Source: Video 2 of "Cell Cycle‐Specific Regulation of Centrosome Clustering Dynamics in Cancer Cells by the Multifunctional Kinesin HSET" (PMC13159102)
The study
The authors ask how the kinesin motor HSET acts on centrosomes in cancer cells and on the pericentriolar protein CDK5RAP2. They use cultured cell lines, simulations and purified proteins.

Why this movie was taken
It is part of the cell-free tests with purified proteins; there are no cells in it. Microtubules stabilised with GMPCPP and labelled with X-rhodamine and biotin (red) are fixed to a glass surface. GFP-tagged full-length CDK5RAP2 (green), HSET and ATP are added and imaged by TIRF microscopy. The methods for this assay give 60 nM GFP-CDK5RAP2, 5 nM HSET without a fluorescent tag (so HSET is not seen) and 1 mM ATP. The video caption names GFP-CDK5RAP2 alone, but the main text says it was purified together with a C-terminal piece of AKAP450; which was used is unsure. Microtubule polarity is not marked. One merged panel, no printed clock or scale bar. The methods give 5 s per frame for 20 min, which fits the 241 frames.

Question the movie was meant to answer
With HSET and ATP present, does the GFP-CDK5RAP2 signal on microtubules change over time, and if so, where and how?

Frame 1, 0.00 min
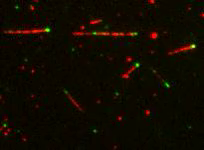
The system is a motor-and-cargo test stripped down to purified parts. GMPCPP-stabilised microtubules, held on the glass, serve as tracks that barely grow or shrink, so changes in GFP should mainly reflect CDK5RAP2 binding, leaving or moving. HSET is a kinesin-14: in other work it steps toward microtubule minus ends, and its tail both binds microtubules, which lets it crosslink and slide them, and binds CDK5RAP2 directly [PMC4802056]. CDK5RAP2 normally helps build the pericentriolar material, where microtubule minus ends are anchored. The experiment asks whether unlabelled HSET can carry or gather CDK5RAP2 along the lattice.

CDK5RAP2 is already unevenly distributed at the first time point. The leftmost, rightmost and short diagonal microtubules carry a compact GFP cluster at one end only, with little along the shaft. A faintly labelled one has a strong cluster at one end and a weak spot on its shaft. The lower, isolated microtubule has only weak GFP at one end, and the smallest almost none. The longest filament differs, with GFP at one end and at interior sites; it may be several microtubules lying end to end.

This one-sided pattern suggests a polarity-dependent process, probably HSET-driven accumulation at minus ends that began before recording. But polarity is unmarked and one frame shows no movement, so direct end binding by CDK5RAP2 remains possible. Scattered GFP spots off the filaments are protein either stuck to the glass or briefly visiting it.

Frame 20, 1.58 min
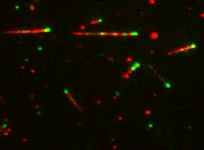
CDK5RAP2 is now seen travelling along microtubules and building up at the end it travels toward. On the short diagonal microtubule, GFP clusters appear near the bare end at about 0.8 min, advance along the shaft, and by 1.58 min one lies against the enlarged end cluster. On the faint microtubule, a cluster crosses most of the length toward the bright end. Clusters on the longest filament also move toward its one bright end, which brightens. Its interior GFP was therefore probably cargo in transit, which weakens my earlier idea of several microtubules end to end.

This one-way movement favours motor transport over diffusion or direct end binding alone, probably by HSET toward minus ends. In other work, single HSET motors are poorly processive but teams walk far, so each cluster may recruit several. The small microtubule near the longest one also gains a clear end cluster, suggesting that arrival outpaces release.

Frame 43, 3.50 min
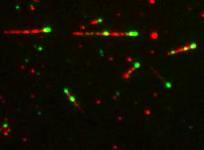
HSET, probably, keeps delivering CDK5RAP2 to one end of each microtubule, and the ends retain it. The clearest run is on the lower, isolated microtubule. A weak cluster appears near its bare end at 2.83 min, then covers about a third of the filament in each of the next two 20-second intervals, toward the end already holding CDK5RAP2. This steady pace supports motor-driven transport. The cluster also becomes roughly three times brighter as it travels, so it probably picks up CDK5RAP2 from solution or the lattice, although moving closer to the glass could add to the TIRF signal.

Arrivals end differently. On the short diagonal microtubule, the trailing cluster is absorbed into a compact end cluster by 1.92 min. On the longest filament, one that reaches the store around 3.1 min extends the end zone back along the shaft, as if cargo were queuing.

Loading continues, and much of it is abrupt. Bright clusters appear within a single 5-second step at 3.33 min, midway along the longest filament and on the rightmost microtubule, and another near the rightmost one's bare end at 3.42 min. None has a precursor of similar brightness on the shaft, so CDK5RAP2 probably lands as ready-made clusters from solution as well as collecting on the lattice.

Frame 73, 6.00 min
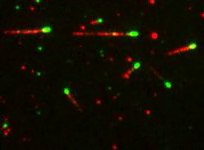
Each microtubule is acting as a conveyor that clears its own shaft: CDK5RAP2 clusters appear on the lattice, move one way, and join the store at the same end, probably the minus end. On the longest filament, the mid-shaft cluster covers about a quarter of the filament by 4.33 min and is taken into the end by 4.75 min. The rightmost microtubule delivers its clusters in succession and has a nearly clear shaft by 6.00 min. The lower microtubule absorbs its bright cluster, then weaker followers. On the short diagonal one, a bright cluster appears on the shaft within one 5-second step at 4.67 min and has joined the end by 5.17 min. Such sudden arrivals again suggest that CDK5RAP2 lands already clustered, not that it gathers molecule by molecule along the shaft.

No cluster is seen leaving an end. Several ends stretch on arrival, then round up, and the longest filament's end zone becomes thicker without lengthening. This weakens my simple queue idea and favours cohesive merging, perhaps through CDK5RAP2 self-association or HSET crosslinks, although release into solution could also limit its length.

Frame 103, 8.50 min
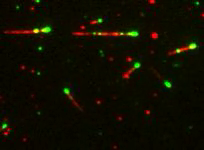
CDK5RAP2 can apparently board a microtubule as a ready-made cluster, which HSET then probably hauls. Beside the leftmost microtubule, a diffuse GFP spot appears just off the shaft at 7.25 min; one 5-second step later it is gone and a bright cluster sits on the nearby lattice. The simplest reading is capture of an assembly from solution, though the link between the two is inferred. A bright cluster also lands near the rightmost microtubule's bare end in one step at 8.17 min and sets off along the shaft.

The leftmost cluster advances about a sixth of the filament in each 25-second step, almost reaching the end store by 8.50 min. On the longest filament, a much dimmer cluster moves at a similar pace with fresh ones following, so a large load does not obviously slow transport.

Transport is not strictly one-way. On the faint microtubule two clusters reach the store in succession around 6.3–6.5 min, but another then slips back from the store by about an eighth of the filament between 6.67 and 6.92 min before turning toward it again. In other work single HSET dimers diffuse both ways and only multi-motor clusters walk steadily [PMC6037785], so this small cluster was probably held by too few engaged motors.

Supply therefore continues, yet the end stores barely enlarge. Dense packing or gradual release could explain this, and near-saturated GFP would hide further gain.

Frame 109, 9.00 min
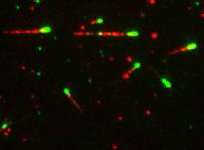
CDK5RAP2 reaches the end stores on several microtubules at once, and more of it seems to board as ready-made clusters. On the faint microtubule, a cluster appears near the store within one 5-second step at 8.67 min, brightens while moving steadily, and touches the store by 9.00 min. The lower microtubule gains one mid-shaft at 8.58 min, which also reaches its end. A separate GFP spot that appears off the filaments for about 10 seconds fits the idea that assemblies exist in solution and briefly visit the surface.

Merging takes longer than contact. On the leftmost and longest microtubules, arrivals stretch the store along the shaft, then it shortens over roughly 15 seconds. Continued HSET hauling probably packs the cargo, with CDK5RAP2 cohesion possibly helping.

Pace is not uniform: on the longest filament, two neighbouring mid-shaft clusters separate as the leader outpaces the follower, perhaps reflecting different motor numbers. The short diagonal microtubule receives no distinct cluster, yet its store persists, arguing against rapid net loss.

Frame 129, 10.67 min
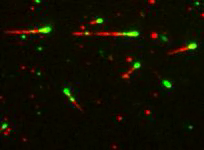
HSET is probably still hauling CDK5RAP2 to the same ends, and the lower microtubule shows two loads in quick succession. Its shaft is clear at 9.83 min; one 5-second step later a bright cluster sits near the bare end. It creeps for about 20 seconds, then moves nearly twice as fast, as if more motors had engaged. A second cluster lands ahead of it, nearer the store, at 10.25 min and is merging by 10.67 min with the first close behind. A GFP spot visible some distance away at 9.83 min vanishes in the same step in which the first cluster appears, so capture is possible but unproven.

A useful contrast appears beside the leftmost microtubule: a GFP assembly that lands there in one step at 9.33 min stays put while clusters on the shafts move. Directed motion therefore seems to require lattice engagement and is not bulk drift. The leftmost shaft itself delivers a cluster by 10.33 min, and a cluster lands near the longest filament's bare end at 10.25 min and heads for its store.

Stores compact after loading: the faint microtubule's two-lobed store becomes one by 9.25 min, and the rightmost one rounds up while its shaft stays clear. This weakens my idea that continued hauling of newcomers drives the packing; cohesion, or motors already in the store, could do it. The longest filament's store stretches, shortens and stretches again as clusters arrive.

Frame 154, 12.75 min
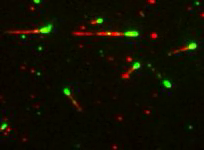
HSET probably continues to supply every clearly followed store, while the leftmost store gains a loose part that does not lie on the shaft. A faint GFP spot shows just beyond its loaded end at 11.08, 11.67 and 12.08 min, each time at the same place and for only 5–10 seconds, and at 12.08 min it bridges to the store. A lobe projecting off the microtubule axis drops out for a single 5-second step at 12.42 min and is back in the next. Repeated flicker at one site fits a tethered, flexible part of the store swinging in and out of the TIRF field better than a series of new CDK5RAP2 dockings, though docking of a first piece is not excluded.

On the longest filament, a cluster covers about an eighth of the length in each 20-second step after 12.08 min. An earlier one crosses almost the whole shaft between 10.25 and 12.17 min at much the same pace, without slowing as it nears the store. The short diagonal microtubule gains a bright cluster within one step at 11.42 min, which is merged by 12.08 min, ending its lull. The rightmost microtubule delivers a weak cluster between 11.58 and 11.92 min, and a dim GFP spot that appears at its bare end at 11.50 min stays there.

The faint microtubule carries a string of weak clusters at 12.75 min, so loading persists while its store hardly grows.

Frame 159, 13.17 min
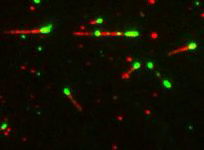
CDK5RAP2 boards two microtubules as large, ready-made clusters, which strengthens the capture idea, and HSET probably starts hauling each almost at once. On the faint microtubule, a bright cluster appears at the bare end within one 5-second step at 13.00 min. It then creeps toward the store behind a weaker cluster that reaches about mid-shaft by 13.17 min. On the longest filament, another appears at 13.08 min, roughly a third of the way along, and has already advanced by 13.17 min, so loading is not confined to the bare end. Neither has a visible precursor on the shaft, so both probably come from solution.

Their size does not hold them back in any consistent way: the heavy cluster on the longest filament starts at least as fast as the small one ahead, while the one on the faint microtubule is slightly slower than its leader. A larger cluster may engage more motors. A weak cluster on the short diagonal microtubule also advances and reaches its store.

The leftmost store's side lobe fades at 12.92 min and returns, favouring a flexible tethered part over stepwise docking. No store visibly shrinks.

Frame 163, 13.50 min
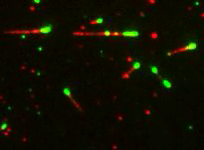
HSET probably hauls the large CDK5RAP2 cluster on the longest filament at least as fast as the small ones, so load size does not slow transport there. The bright cluster advances about a seventh of the filament in 20 seconds, slightly closing on the weaker one ahead. The leading cluster touches the store by 13.25 min and has merged with it by 13.33 min, lengthening it back along the shaft.

On the faint microtubule, the bright cluster moves only about two-thirds as fast. The weak cluster ahead stalls near mid-shaft and then dims, with only a faint trace nearer the store by 13.50 min. Some of its CDK5RAP2 may have been released, or the cluster may have spread out. Transport therefore varies between filaments, perhaps because motor number or contact with the lattice varies.

On the rightmost microtubule, the dim GFP spot that has sat at the bare end since about 11.5 min becomes roughly twice as bright at 13.42 min but does not move, so CDK5RAP2 can add to a stationary deposit. The store stretches along the shaft for a single frame at 13.50 min without an obvious arrival, so faint cargo or loosening of the store could be responsible.

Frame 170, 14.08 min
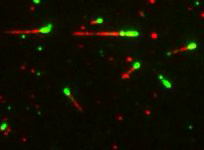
CDK5RAP2 clusters can change size on the way: the large cluster on the faint microtubule keeps moving, covering about two-thirds of its remaining distance to the store, but loses roughly two-fifths of its GFP signal. Faint GFP bridges the gap ahead by 13.83 min, and the store then tapers toward the cluster. Some CDK5RAP2 has therefore probably run ahead on faster motors, while some may have been released. Bleaching is unlikely, because nearby stores stay bright, though lifting off the glass could contribute.

On the longest filament, the bright cluster closes on the slower, weak one, which merges with the store by 13.92 min. The bright cluster then slows by roughly a fifth to a third and at 14.08 min abuts the store without fusing, fitting crowding of HSET and cargo there.

The rightmost microtubule's store rounds up, but the spot at its bare end stays put, so binding at an end does not guarantee transport; this material may lack engaged HSET or be stuck to the glass.

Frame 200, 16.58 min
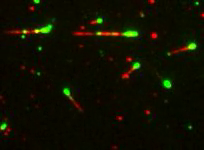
HSET probably keeps the supply running on most microtubules, so this late in the recording motor, ATP and free CDK5RAP2 are not obviously limiting. The short diagonal microtubule loads a cluster at its bare end at 15.33 min; 25 seconds later GFP forms a wedge against the store, and by 16.58 min the two have largely merged. On the leftmost microtubule, weak clusters enter near the bare end from 15.33 min, and a bright one lands on the shaft in one step at 16.08 min and runs to the edge of the store by 16.58 min. A second bright cluster behind it has stood still since about 16.4 min.

The longest filament absorbs the cluster that had abutted its store by 14.50 min, and newer ones follow. One that lands at 15.75 min, just before a gap in the tubulin signal about a third of the way along, moves at only about half the usual pace, and slows further after crossing the gap. The gap may be a junction or damaged stretch where motors engage poorly, or this cluster may have few motors. Pausing therefore happens on ordinary shaft as well as near stores.

The faint microtubule's store takes in its remnant cluster by 14.50 min, then slowly rounds up with no obvious new arrivals, which favours cohesion within the store. The rightmost microtubule's bare-end spot never moves, so it is probably stuck or lacks engaged HSET.

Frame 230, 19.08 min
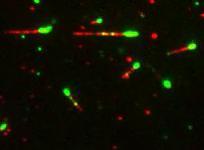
HSET probably still moves CDK5RAP2 the same way as the recording nears its end, but loading comes in bursts that differ between microtubules. The leftmost microtubule delivers both its shaft clusters by 17.42 min, including the one that had been standing still, which resumes after 16.67 min. It then carries only weak speckles, so its lull reflects scarce loading, not stalled transport.

On the longest filament, the slow cluster almost stops until 16.83 min, then a bright part of it sets off at normal speed or faster while weak GFP stays behind. Stalled cargo can therefore be picked up again, perhaps when more motors engage, and can split. A weak cluster that enters upstream of the tubulin gap at 16.67 min crosses it by 17.42 min without slowing, so the gap is not a general barrier. At 19.08 min two bright clusters are on the way.

The lower microtubule, nearly clear at 18.67 min, gains a bright cluster on its shaft at 19.00 min, while weak GFP returns to the short diagonal and faint shafts.

Beyond the leftmost store, a GFP spot flashes strongly at 17.6–17.8 min and again several times from 18.5 min, always at the same place as the earlier faint one. This again fits a tethered piece moving in and out of the TIRF field, and gives no support for repeated docking. The stores persist with little net growth, so gradual release may balance delivery, though saturation could hide gain.

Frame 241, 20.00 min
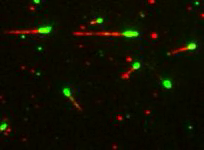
HSET probably completes one last clear delivery on the lower microtubule: its bright CDK5RAP2 cluster touches the store by 19.42 min, draws it into a taper by 19.50 min, and is packed into a rounded store by 20.00 min. That fast merging again favours cohesion.

On the longest filament, the leading bright cluster reaches the store by about 19.4 min. Its follower moves until 19.17 min and then loses much of its signal. Weak GFP lingers near mid-shaft to the end, so most of the follower may have stalled and come off, or part of it may have gone on as dimmer pieces. Nothing bright replaces them. Other shafts are similarly sparse, so this is another loading lull. A diffuse GFP assembly appears near the leftmost microtubule at 19.25 min and is gone by 19.42 min, showing that cargo can visit the surface without being captured. The rightmost bare-end spot still has not moved.

Over 20 minutes, CDK5RAP2 therefore moves predominantly one way and is retained at one end per microtubule, while store growth levels off in the last few minutes. HSET-driven minus-end transport fits best, but proof needs marked polarity and runs without HSET or ATP.

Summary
In this purified system, unlabelled HSET probably uses ATP to carry CDK5RAP2 along fixed microtubules toward minus ends. Several microtubules already hold CDK5RAP2 at one end at 0.00 min, while the lower one has little and the smallest almost none. By 1.58 min clusters run along the shafts to one end, and by 6.00 min they have built clear stores there. Many bright clusters appear within one 5-second step with no comparable precursor on the shaft (for example 3.33, 8.67, 9.92, 11.42, 13.00, 13.08 and 16.08 min), so CDK5RAP2 probably often boards as assemblies from solution. Arriving clusters touch, stretch and merge with the store, which then often rounds up, suggesting cohesion.

Delivery continues in bursts. The longest filament's bright cluster abuts its store at 14.08 min and is absorbed by 14.50 min; the lower microtubule completes a last delivery by 20.00 min. The stores keep growing after 6 min, on every microtubule: their bright area rises by about a third on the rightmost and short diagonal ones and roughly doubles on the longest, leftmost and faint ones, often in steps that follow large deliveries. Most level off at around 12–15 min, the leftmost later. Gradual release or scarcer delivery could explain the plateau, but dense packing or saturated GFP could hide further gain.

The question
Yes: CDK5RAP2 signal changes by moving along shafts, predominantly in one direction, and collecting at one end of each clearly followed microtubule. As it collects, the store extends from that tip back toward the opposite end, by about a sixth of the length of the longest filament over 20 min. The authors' caption says that transport starts at the tip and expands toward the opposite end; this store growth fits that wording, but individual clusters travel the other way, toward the loaded tip. Comparing 0.00 with 6.00 min shows the accumulation, and 12.75 and 20.00 min show its growth and retention. Transport is clearest at 2.83–3.50 min on the lower microtubule and 13.08–14.50 min on the longest.

The movie answers where and how the signal changes clearly, but the mechanism only partly. Steady runs favour a motor over diffusion, and in other work the HSET tail binds CDK5RAP2 directly [PMC4802056] while clustered HSET carries tubulin processively to minus ends [PMC6037785]. Yet HSET is unseen, polarity is unmarked, and this movie has no control without HSET or ATP. Minus-end transport by HSET is therefore the best inference, not a demonstration.

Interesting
First, CDK5RAP2 stores behave cohesively: arrivals taper into them and then round up (19.42–20.00 min, lower microtubule). This could mean CDK5RAP2 self-association or HSET crosslinking. In other work CDK5RAP2 alone assembles into micron-scale scaffolds that recruit HSET [PMC12273628]. I am moderately sure of the merging, but unsure of its cause. Photobleaching half a store, and repeating with self-association mutants or tail-deleted HSET, would help separate these.

Second, cluster size does not set speed. Across about twenty runs, brightness and speed show no correlation, and one of the brightest clusters was among the faster ones (13.08–14.00 min, longest filament). Instead, clusters stall and restart (16.4–16.9 min, leftmost and longest), and one slips back from the store before returning (6.67–7.08 min, faint microtubule). The number of engaged motors may matter more than load. Confidence is moderate for the behaviour, low for its cause. Two-colour imaging with labelled HSET could relate motor number to cluster speed.

Third, the two longest microtubules have the largest stores at 20.00 min, so a longer shaft may capture more cargo, as an antenna. Confidence is low: the sample is small, and the short, faint microtubule also has a large store. Unsaturated GFP intensity could be plotted against length for many microtubules.

